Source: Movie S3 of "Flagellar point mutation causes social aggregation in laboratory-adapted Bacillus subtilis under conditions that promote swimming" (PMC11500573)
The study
The authors work with Bacillus subtilis strain 3610 and with SH2, a strain derived from it by long-term batch culture in LB broth. SH2 carries several mutations, including one in the flagellin gene hag and one in cheA, which encodes a chemotaxis histidine kinase that acts on the flagellar motor. They study how these changes affect cell behaviour in liquid.

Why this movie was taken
It is one of three movies of log-phase cells in LB, for comparing SH2 (S1), ancestral 3610 (S2) and a cheA deletion in the 3610 background (S3, this one). Single greyscale transmitted-light view, with no fluorescent marker mentioned; the methods name DIC, but the exact mode for this movie is not stated. The methods describe a drop of culture under a raised coverslip bridge, so cells may lie at different depths. Imaged at 250 ms per frame, 41 frames, about 10 s. No scale bar or clock is printed.

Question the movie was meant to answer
How do individual cells without cheA behave in liquid broth, whether and how do they move, and what happens when they meet?

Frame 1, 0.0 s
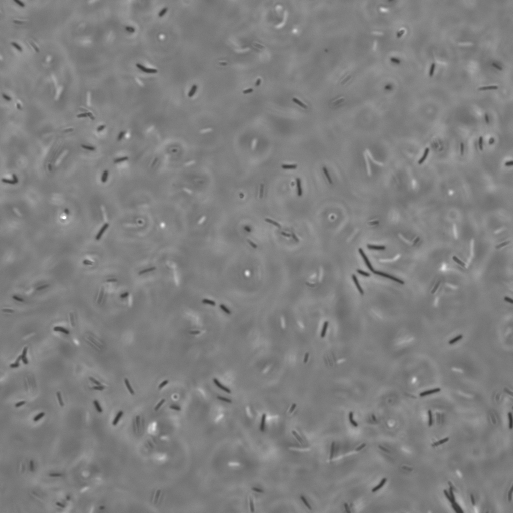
These are log-phase *Bacillus subtilis* cells suspended in broth, each a rod that would normally swim with many flagella spread over its body. Every flagellum is a helical filament of Hag flagellin turned by a membrane motor powered by ion flow. Chemoreceptors control the kinase CheA, which phosphorylates CheY. In *B. subtilis*, unlike *E. coli*, CheY-P favours counterclockwise rotation, which bundles the filaments for a smooth run. Without CheA, motors should therefore default to clockwise, so earlier work predicts powered cells that tumble almost constantly and travel little. The movie tests whether this holds, and whether cells that meet separate or stay together.

At this moment the population is dispersed: most cells are single rods or short pairs, some probably still joined after division, and long chains are scarce. Cells point in all directions, and some stand nearly end-on as dots or rings, as expected of free cells in a deep drop. A few touch in small angular groups, including a branched set right of centre and a denser bundle near the lower right edge. Whether these are adhesions, unseparated sisters or chance overlaps at different depths is not yet clear. One still frame cannot distinguish tumbling, swimming or Brownian drift.

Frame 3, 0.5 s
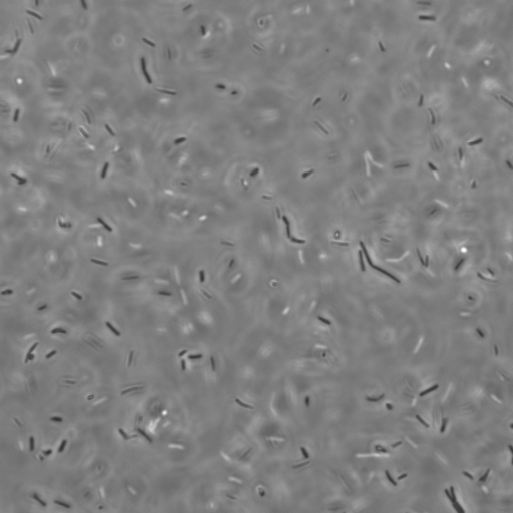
The motors are clearly powered without CheA: within half a second most free cells have changed position, angle or depth so much that few can be matched with confidence. Brownian motion should turn rods this size only modestly in that time, and bulk flow is unlikely because the long bent chain right of centre and the lower-right bundle hardly move. One isolated rod near mid-field, if matched correctly, swings through steep angles twice while shifting by less than about a body length. That fits the near-constant tumbling expected from clockwise-biased motors, although 250 ms sampling cannot exclude short runs by other cells. A rod toward the lower right also pivots almost in place, perhaps because it is held at a surface.

The branched set proves to be only partly a unit: the bent chain persists, while the short rods around it rearrange and only one remains close alongside. Closeness alone therefore does not imply lasting adhesion; the chain itself is probably unseparated sisters.

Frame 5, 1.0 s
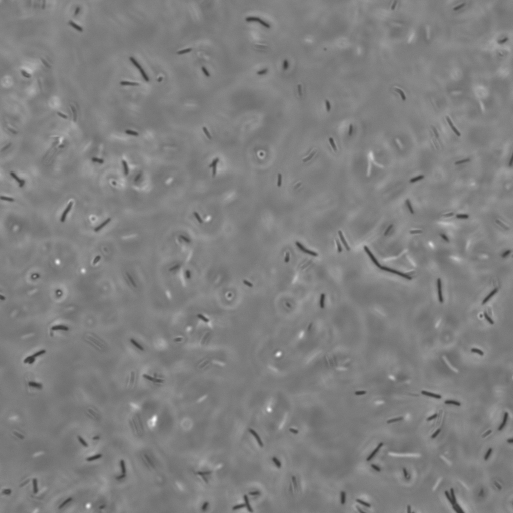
Without CheA, the cells keep moving vigorously, but not only by reorienting on the spot. Two probable matches move along their own axes with little turning: a short rod beside the long cell at upper left covers nearly two of its lengths, and a long out-of-focus rod at lower right shifts by almost one. Tumbling is therefore probably not continuous in every cell; brief counterclockwise intervals may still form a bundle. Meanwhile the pivoting rod at lower right swings about 40° one way, after an opposite swing of about 25° in the first 250 ms. Its outer end sweeps while the end beside a faint, defocused rod hardly moves, so it is probably held at that end, by the glass or by the faint cell, and its motors push it to and fro.

Meetings look brief. The short upper-left rod reaches the long cell's tip, then passes beyond it within about 250 ms, though they may lie at different depths. The rod beside the bent chain separates too, so that closeness was not lasting adhesion. The chain itself only shifts and turns slightly. A few groups, including the lower-right bundle, stay in place, probably attached to glass.

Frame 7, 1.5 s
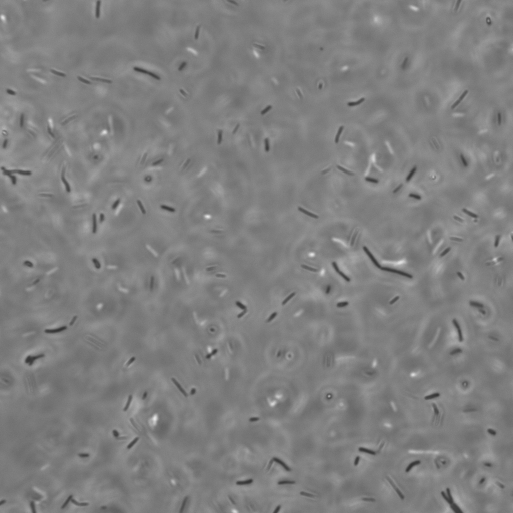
At least some cells without CheA can sustain directed travel. A slightly bent rod right of mid-field, probably a dividing pair, advances in both 250 ms steps, covering almost two of its lengths while rocking by about 35° and then partly back, so thrust and steering go together. The long out-of-focus rod at lower right also continues lengthwise, more slowly, at about a third of its length per step and nearly dead straight. These runs therefore look longer than the "brief" intervals suggested earlier. The flagella may still bundle counterclockwise at times, or clockwise filaments may form a propulsive bundle, as in an E. coli strain with right-handed filaments that swims forward on clockwise rotation (PMC7522084).

Other cells mainly reorient: two lower-right rods turn nearly in place in opposite senses, one of them the tethered pivoting cell, now swinging back by about 30°, while the long upper-left cell swings about 30° with little travel. That fits independent propulsion or local constraint better than shared flow.

The compact group at lower left stays together while its outline changes, so its members probably remain attached yet still move. The bent chain is essentially stationary.

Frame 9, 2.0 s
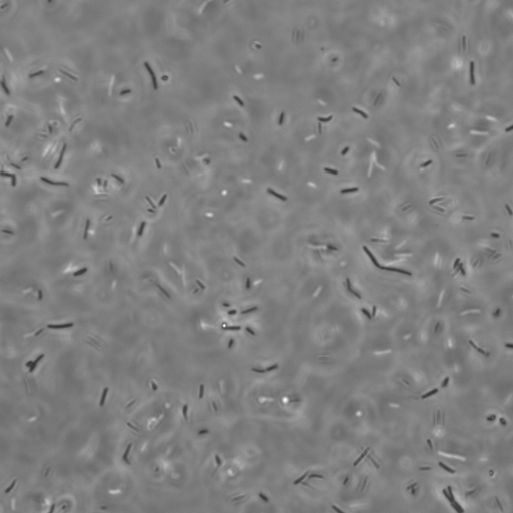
Motile cells without CheA come together and part again within fractions of a second, while a few groups persist. At the far left edge, the long arm of a branched group slips away along its own axis, by nearly a body length and then about half of one, leaving a smaller hooked pair behind. That arm was therefore probably only crossing or briefly touching the others. Likewise, at lower right a short rod swings up to the end of the pivoting cell and passes beyond it, though the two may differ in depth.

The long upper-left cell reverses its turn: it swings back by about 40°, mostly in the second 250 ms, with its centre nearly fixed. A reversal on the spot fits competing flagella better than one steady torque. A bent pair beside the large chain advances, then slows and bends more sharply, as expected if two sister cells flex at their division site.

The lower-left group still rearranges without dispersing. Several cells gather near mid-field with gaps between them, which does not yet show adhesion.

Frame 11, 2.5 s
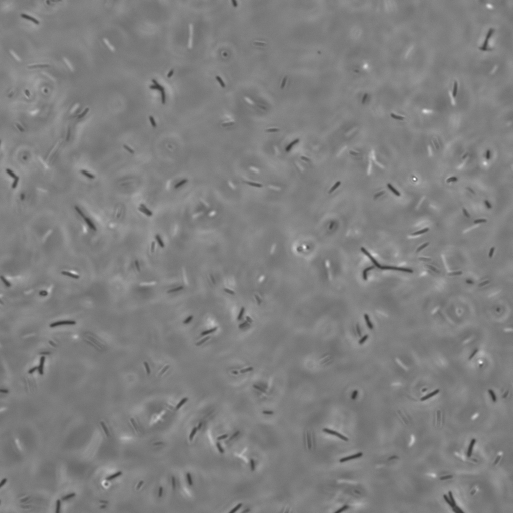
Cells without CheA can converge without staying together. The loosely gathered cells near mid-field crowd into a compact, overlapping knot within 250 ms, then by 2.5 s only smaller, separated groups lie there. Individual matches are uncertain, but the knot itself does not hold, so it looks more like a brief encounter than stable adhesion.

The long cell that left the group at the far left keeps travelling: it turns by roughly 30° and moves about two-thirds of its length, then runs nearly straight for about three-quarters of a length. This strengthens the case for sustained propulsion. The hooked pair it left remains, still flexing.

Two new contacts are possible. A hooked pair now abuts the bend of the large chain, and a short arm lies across the long upper-left cell, which itself drifts by about half a length and so is not anchored. Both contacts could be overlaps at different depths. The lower-right pivoting cell has nearly stopped turning; its motors may be balanced for the moment, or it may have become more firmly held.

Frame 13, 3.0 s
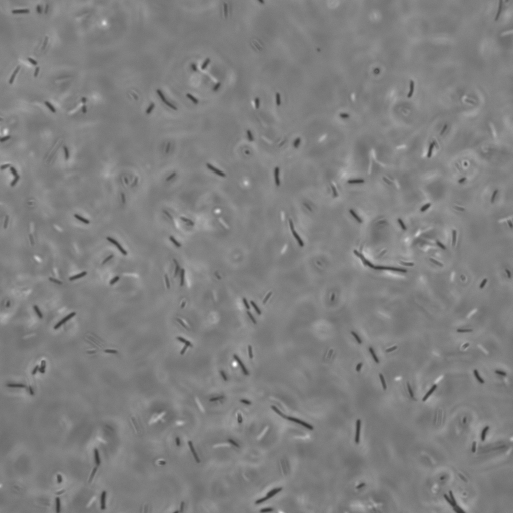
Cells without CheA keep combining travel with turning, and contacts continue to resolve. If matched correctly, the long cell that left the far-left group folds sharply near its middle by 2.75 s, then straightens and advances about another length, as linked sisters might while their flagella push unevenly. In the lower middle, a bent pair moves lengthwise in both steps, while the rod next to it swings from nearly level to upright as it moves forward: a curved path rather than a turn on the spot. Swimming close to the glass could curve it, as could imperfect bundling.

Both possible contacts noted at 2.5 s fail: the short arm separates from the long upper-left cell, and the hooked pair is no longer recognisable at the chain's bend, although a cell may still overlap one arm. The far-left pair, lower-left group and lower-right bundle persist. The lower-right pivoting cell turns again by about 20°, so its pause was not firmer attachment.

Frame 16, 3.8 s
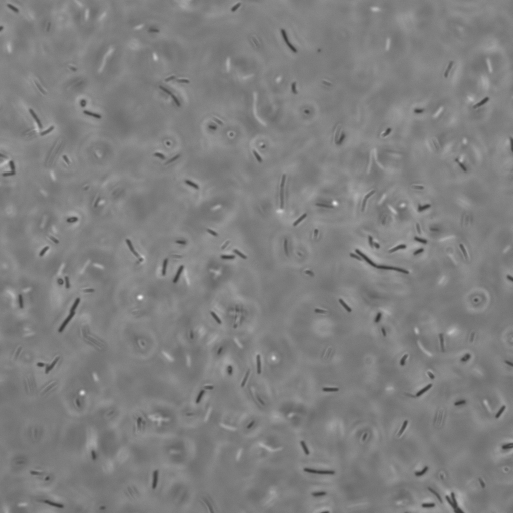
Cells without CheA still advance in bouts rather than only tumbling. If matched correctly, a long bent rod near mid-field, probably linked sisters, moves roughly along its axis by more than half its length, flexes and almost stalls for one 250 ms step, then straightens and advances again. Such pauses could come from sisters pushing out of step or from a bundle loosening and re-forming.

The tethered cell behaves differently. The lower-right pivoting cell rocks back and forth by roughly 10 to 20° in every step, as it has done on and off from the start; motor torque working against a hold at one end could explain this. The long upper-left cell has largely stopped turning, but it has drifted nearly a length since 2.0 s, so it is not anchored.

At left, a long rod swings about 25° and another cell comes up to its end, nearly in line by 3.5 s and touching or overlapping end to end by 3.8 s. Because they arrive separately, these are not unseparated sisters, but adhesion is unproven. Short rods come and go beside the bent chain, whereas the far-left and lower-left groups persist, still flexing.

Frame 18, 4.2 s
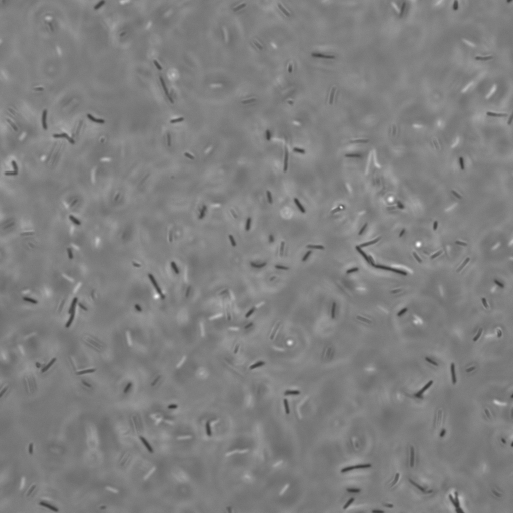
Several longer cells without CheA now sustain propulsion in different directions, which argues further against shared flow. The long mid-field rod continues nearly lengthwise, over half its length per 250 ms step, tilting slightly and recovering. A long rod at lower right runs level for slightly over one length in total, and another at left-centre advances obliquely along its axis by about two-thirds of a length per step. Near the top, a rod instead swings by about 50° while advancing, tracing a curved run. Long or paired cells probably hold direction better because they resist rotation more, but they are also easiest to match, so shorter cells may tumble more than these tracks imply.

Most contacts still turn over, but one now lasts. At left, a cell remains at the tip of the long rod at 4.0 s, apparently tilted or hooked around it, and a rod again lies end to end there at 4.2 s. If it is the same partner, this contact has outlasted the passing crossings, so weak adhesion is possible, although overlap at different depths is not excluded. The bent chain gains and loses neighbours, and a rod now meets its upper tip. The far-left pair persists, and the upper-left long cell resumes turning by about 20°, so its stop was only a pause.

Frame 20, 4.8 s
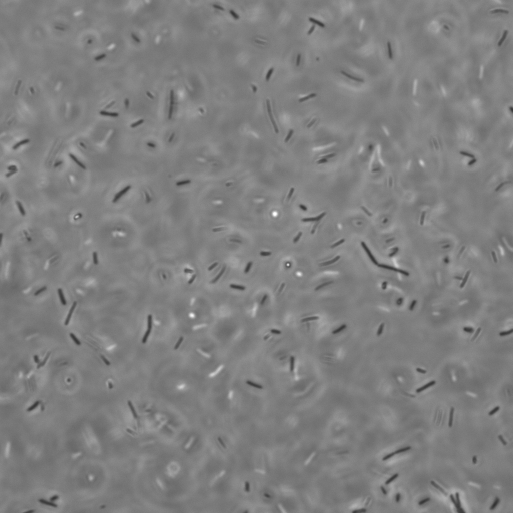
Cells without CheA still run in nearly straight lines. If matched correctly, an upright single rod at lower right moves along its axis by about one length in each 250 ms step, with little turning. It is a single cell but one of the longer ones in view, so this implies that a coordinated flagellar bundle can form without CheA, yet leaves open whether short cells hold direction as well. The long lower-right rod also keeps going, nearly two-thirds of a length per step, and the long mid-field rod still advances by over half. At left-centre, a long rod turns by about 45° while advancing two-thirds of a length per step, and bends near its middle, as linked sisters might under uneven thrust.

The end contact at left finally resolves: a rod lies across the long cell's tip at 4.5 s, but by 4.8 s a gap separates them. Contacts around the large chain resolve too: the rod at its upper tip is separate by 4.5 s, when other cells lie across or beside its lower arm, yet by 4.8 s its bend and tip are clear. A new branched group forms near mid-field, but whether it is bound is unknown. The far-left pair persists, still flexing, and the pivoting cell turns back by 10 to 15°.

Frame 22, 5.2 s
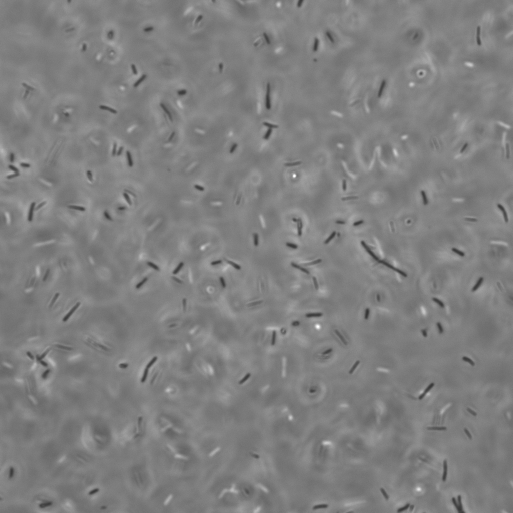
Cells without CheA still meet and part faster than any stable clump could form. Near mid-field, several short rods crowd into a crossed knot at 5.0 s, but by 5.2 s three rods lie apart there. The branched group that had just formed nearby changes shape in every frame, into a V-shaped crossing and then a smaller hooked overlap, so I cannot tell whether the same cells stay together or new ones pass through.

Sustained thrust continues: the long left-centre rod advances along its axis by about two-thirds, then just over half of its length. It straightens and then bends again, as linked sisters with a flexible division site might. If matched correctly, it is the rod that has been under way since 3.8 s.

The large chain opens its bend by roughly 15°, mostly in the first step, while its ends barely move. Its joint is therefore flexible, and cells passing beside it may have pushed it, though its own flagella could too. The far-left pair and lower-left group persist, with extra rods close by. The upper-left long cell and the lower-right pivoting cell turn about 20–30°, mostly in the second step.

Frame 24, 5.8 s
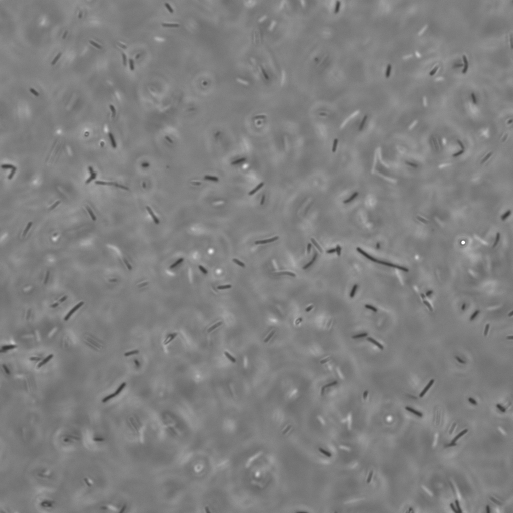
Cells without CheA keep crossing paths without accumulating. The lower-left group becomes a crossed tangle at 5.5 s as other rods pass over it, but by 5.8 s a long rod with a short rod alongside is left, much like the V-shaped pair seen there before the tangle. The core therefore probably holds while visitors come and go, although cell identity through the tangle is uncertain. A crossed knot near mid-field also disappears within 250 ms. The far-left hooked pair has lost its extra neighbours but remains joined, probably as unseparated sisters.

The large chain turns by about 15° around its nearly fixed middle, mostly in the second step. It is therefore not glued down along its length; its own flagella or passing cells could supply the torque. The long bent rod that came from left-centre is now at lower left; it turns by about 25° and then holds direction, covering nearly two-thirds of its length per step. Its travel has lasted about two seconds, so propulsion without CheA can persist through several changes of heading. The lower-right pivoting cell only rocks back and forth.

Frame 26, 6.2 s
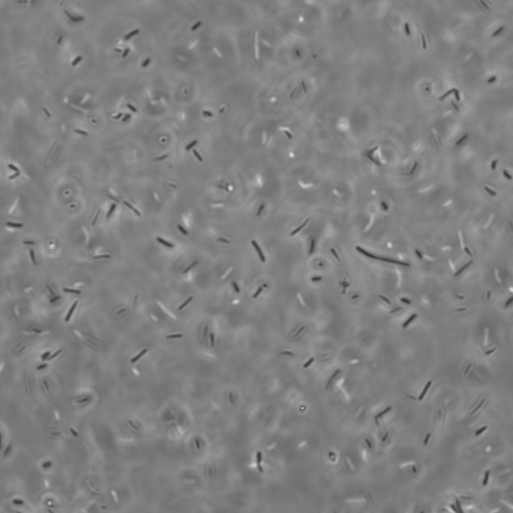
Cells without CheA keep swimming in curved bouts, and crowding again fails to hold them together. At mid-field, several rods fan out from almost one point at 6.0 s but lie clearly apart by 6.2 s, so this is another crossing. If matched correctly, a long rod beside them advances by about one length, then just over half, turning some 10 to 15° per step. At left-centre, another first runs nearly lengthwise, then veers by about 25° while still advancing. Such veering probably reflects imperfect bundling, uneven thrust or a nearby surface, rather than full tumbles.

The large chain swings by only about 6°, now with its upper end nearly fixed and its lower end moving. That weakens my earlier picture of a central pivot and hints at a hold near the upper end. The far-left pair turns by roughly 30° with its fold kept, as expected of linked sisters. At lower left, two short rods now crowd the lingering long cell, consistent with changing neighbours.

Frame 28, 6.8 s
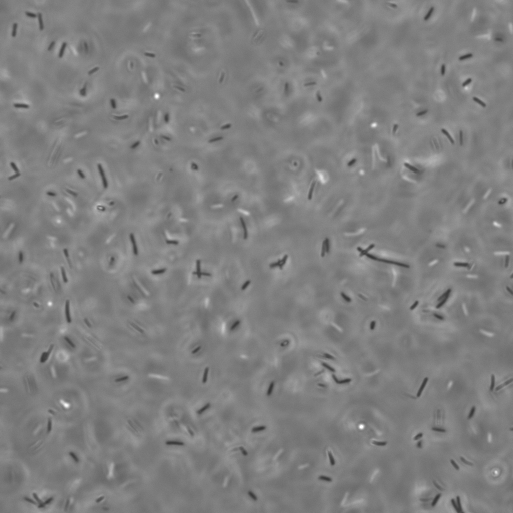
Cells without CheA combine turning and thrust within single bouts, and encounters keep forming new temporary groups. If matched correctly, a long rod left of the large chain turns by about 35° while advancing three-quarters of a length, then runs nearly straight for about one length. A second long rod at mid-field advances by about 0.6 length per step, turning some 20° only in the second. Such steering without stopping suits a flagellar bundle that partly loosens and regains thrust better than a full tumble.

Short rods lying apart at 6.5 s probably converge into the branched knot at mid-field by 6.8 s; a separate cross appears beside it. Binding is unproven in either. The lower-left long cell again has only one clear neighbour.

The chain barely moves as short rods reach its upper end, so contact need not turn it. Several defocused rods, including one at upper left, also stay put, probably surface-attached, which argues against bulk flow, at least near them. The far-left pair opens its fold by roughly 20° yet stays linked.

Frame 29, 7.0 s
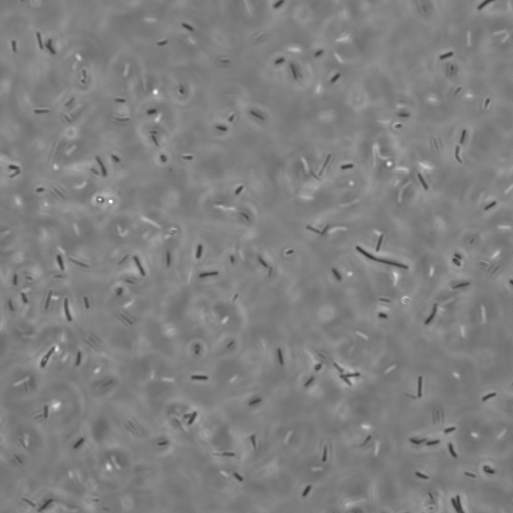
Without CheA, even the groups that had just formed fail to last 250 ms. The mid-field cross opens into what are probably its own members, a short upright rod and a longer level one lying clearly apart. The branched knot beside it also disperses, leaving at most two rods nearby, so both were most likely crossings rather than adhesions. The short rods at the large chain's upper end leave too, and another now points toward its middle while the chain hardly moves.

Propulsion continues: if matched correctly, the long rod at left-centre advances by about one length while veering only 10 to 15°.

The far-left pair snaps from roughly a right angle to a much tighter fold yet stays linked, supporting a flexible joint between sisters. The lower-right pivoting cell swings about 20° with its lower end still nearly fixed beside the faint rod, so it remains tethered at that end. At lower middle, a rod now meets a hooked pair, but binding is unproven.

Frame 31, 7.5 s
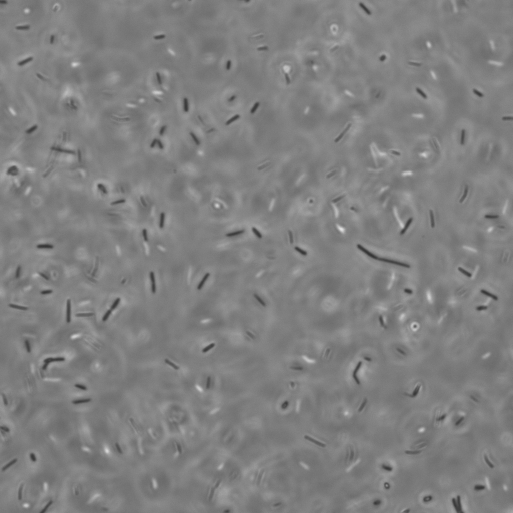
Without CheA, cells still alternate between turning and travel. If matched correctly, a long rod at left-centre turns about 50° almost in place in the first 250 ms, then holds direction with little advance, resembling a tumble that ends. Nearby, a rod runs lengthwise by just over one length in the second step, while a notched pair, evidently unseparated sisters, straightens and turns about 40° as it advances.

At lower left, the lingering long cell swings about 30°, then another 25°, with one end nearly fixed. This suggests an anchored end, like the lower-right pivoting cell. The latter also keeps a faint, defocused rod at its foot, so a partner cell, not only glass, may hold it.

At upper left, a rod slides across a stationary, defocused rod, so that cross is probably an overlap in depth. The rod at the large chain's middle leaves while the chain hardly moves. At lower middle, the hooked pair apparently persists but its neighbours change, arguing against lasting binding there.

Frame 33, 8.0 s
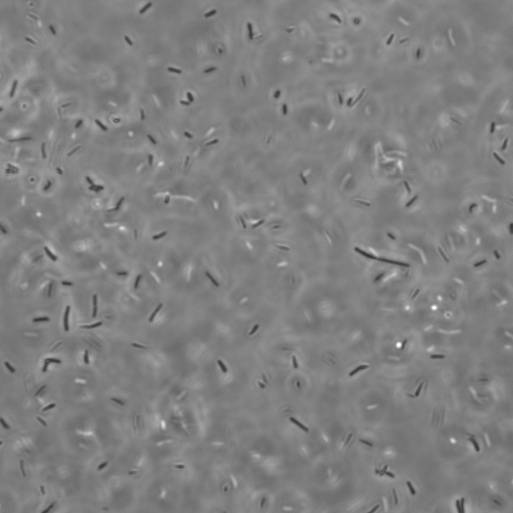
Cells without CheA still pass through one another's positions without being caught. At left-centre, a level rod, if matched correctly, runs just over one length per 250 ms, crosses an upright long cell at 7.8 s and comes out on its far side; the long cell barely shifts, so they probably passed at different depths. At upper left, the rod slides off the stationary defocused rod, supporting my depth-overlap reading.

Nearby, a long rod swings by roughly 60° almost in place in the first step, then holds direction, again resembling a tumble that ends. Its neighbour instead advances lengthwise by about 0.8, then 0.5 length, while tilting gradually, so turning and running are not synchronised between cells.

The lower-middle hooked pair loses its neighbour, straightens and turns with little travel, consistent with linked sisters. The large chain barely changes its position or bend. New branched knots form at upper left and lower right; binding is unproven.

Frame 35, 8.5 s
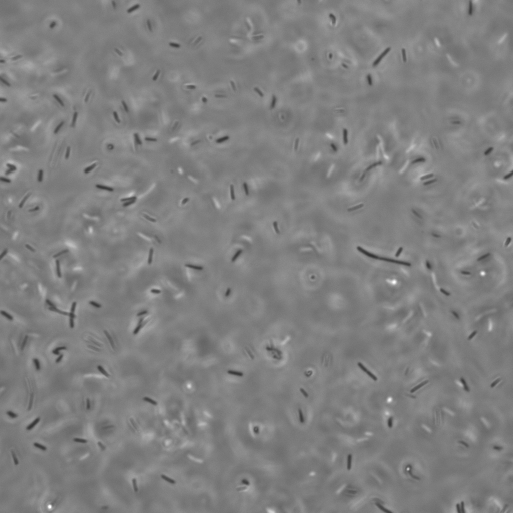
Without CheA, thrust and reorientation still alternate from cell to cell. If matched correctly, the long rod in the upper-right group swims away from its neighbours almost straight, at nearly one length per 250 ms. A left-centre rod veers about 20°, then 15°, as it advances a little over a third, then about three-quarters of a length: a curved run. The hooked lower-middle pair, probably linked sisters, instead straightens and swings about 70° in the same sense with little travel, closer to a tumble.

The upper-left branched knot opens into two separate rods by 8.2 s and stays apart, so it was not firm adhesion. The lower-right knot shifts but holds for 250 ms, then is no longer recognisable. A short rod probably passes across the large chain's lower arm while the chain barely moves, suggesting different depths or very weak contact. The far-left pair persists. At lower left, the nearly stationary upright cell exchanges one neighbour for another. A new knot near mid-field remains untested.

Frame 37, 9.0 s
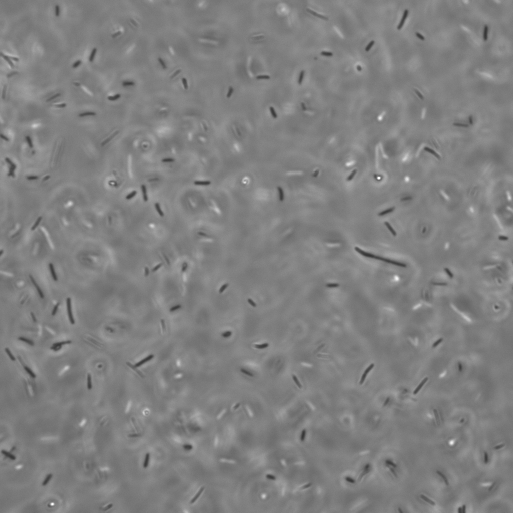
Cells without CheA still divide between sustained runs and turning on the spot. The long rod that left the upper-right group advances about 0.9 of a length in each 250 ms step, veering nearly 20° only in the first. Its run has therefore lasted about a second and carried it almost four lengths, longer than expected if motors only disrupted the bundle. The bent lower-right cell, the hooked linked sisters noted earlier, instead turns about 80° across both steps with its centre nearly fixed. Unequal thrust from the two sisters could turn them this way, as could a surface hold.

Contacts again resolve quickly. The bent cell touching the lower-left upright cell separates within 250 ms and is unrecognisable by 9.0 s, while the upright cell only tilts by 15–20°. The mid-field knot also breaks up, so neither was stable adhesion. The folded group just below is different: it stays put but compacts, perhaps flexible sisters plus a held neighbour. The far-left pair persists. The large chain keeps its place, but its bend relaxes by about 10°, mostly in the second step.

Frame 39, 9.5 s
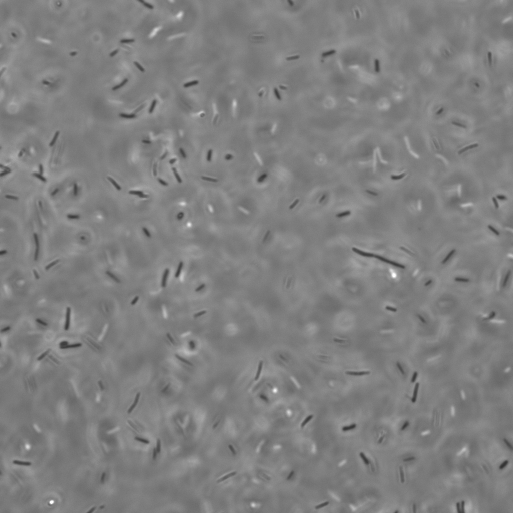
Cells without CheA can still sustain directed runs while crowding again fails to bind them. If matched correctly, a long rod above the lower-left upright cell advances about 0.7, then nearly 0.8 of its length, turning roughly 25° in the first step and then running almost straight. The upright cell itself only tilts gradually by about 20°.

The bent lower-right sisters flex, then straighten and swing about 50°, mostly in the second step, with little travel. Uneven thrust at their shared joint could explain this. The nearby pivoting cell turns about 30° with its lower end nearly fixed, supporting a tether there.

At lower right, several rods collapse into a knot at 9.2 s, but it has opened by 9.5 s. Short rods gathered at left-centre keep gaps between them and rearrange, so they need not be adhering. The folded lower-left group and far-left pair persist. The large chain now lies almost straight, perhaps bent slightly the other way, and shows a narrow notch at the joint where it was bent, about two-fifths of the way from its upper end. That strengthens the case for unseparated sisters hinged at a division site.

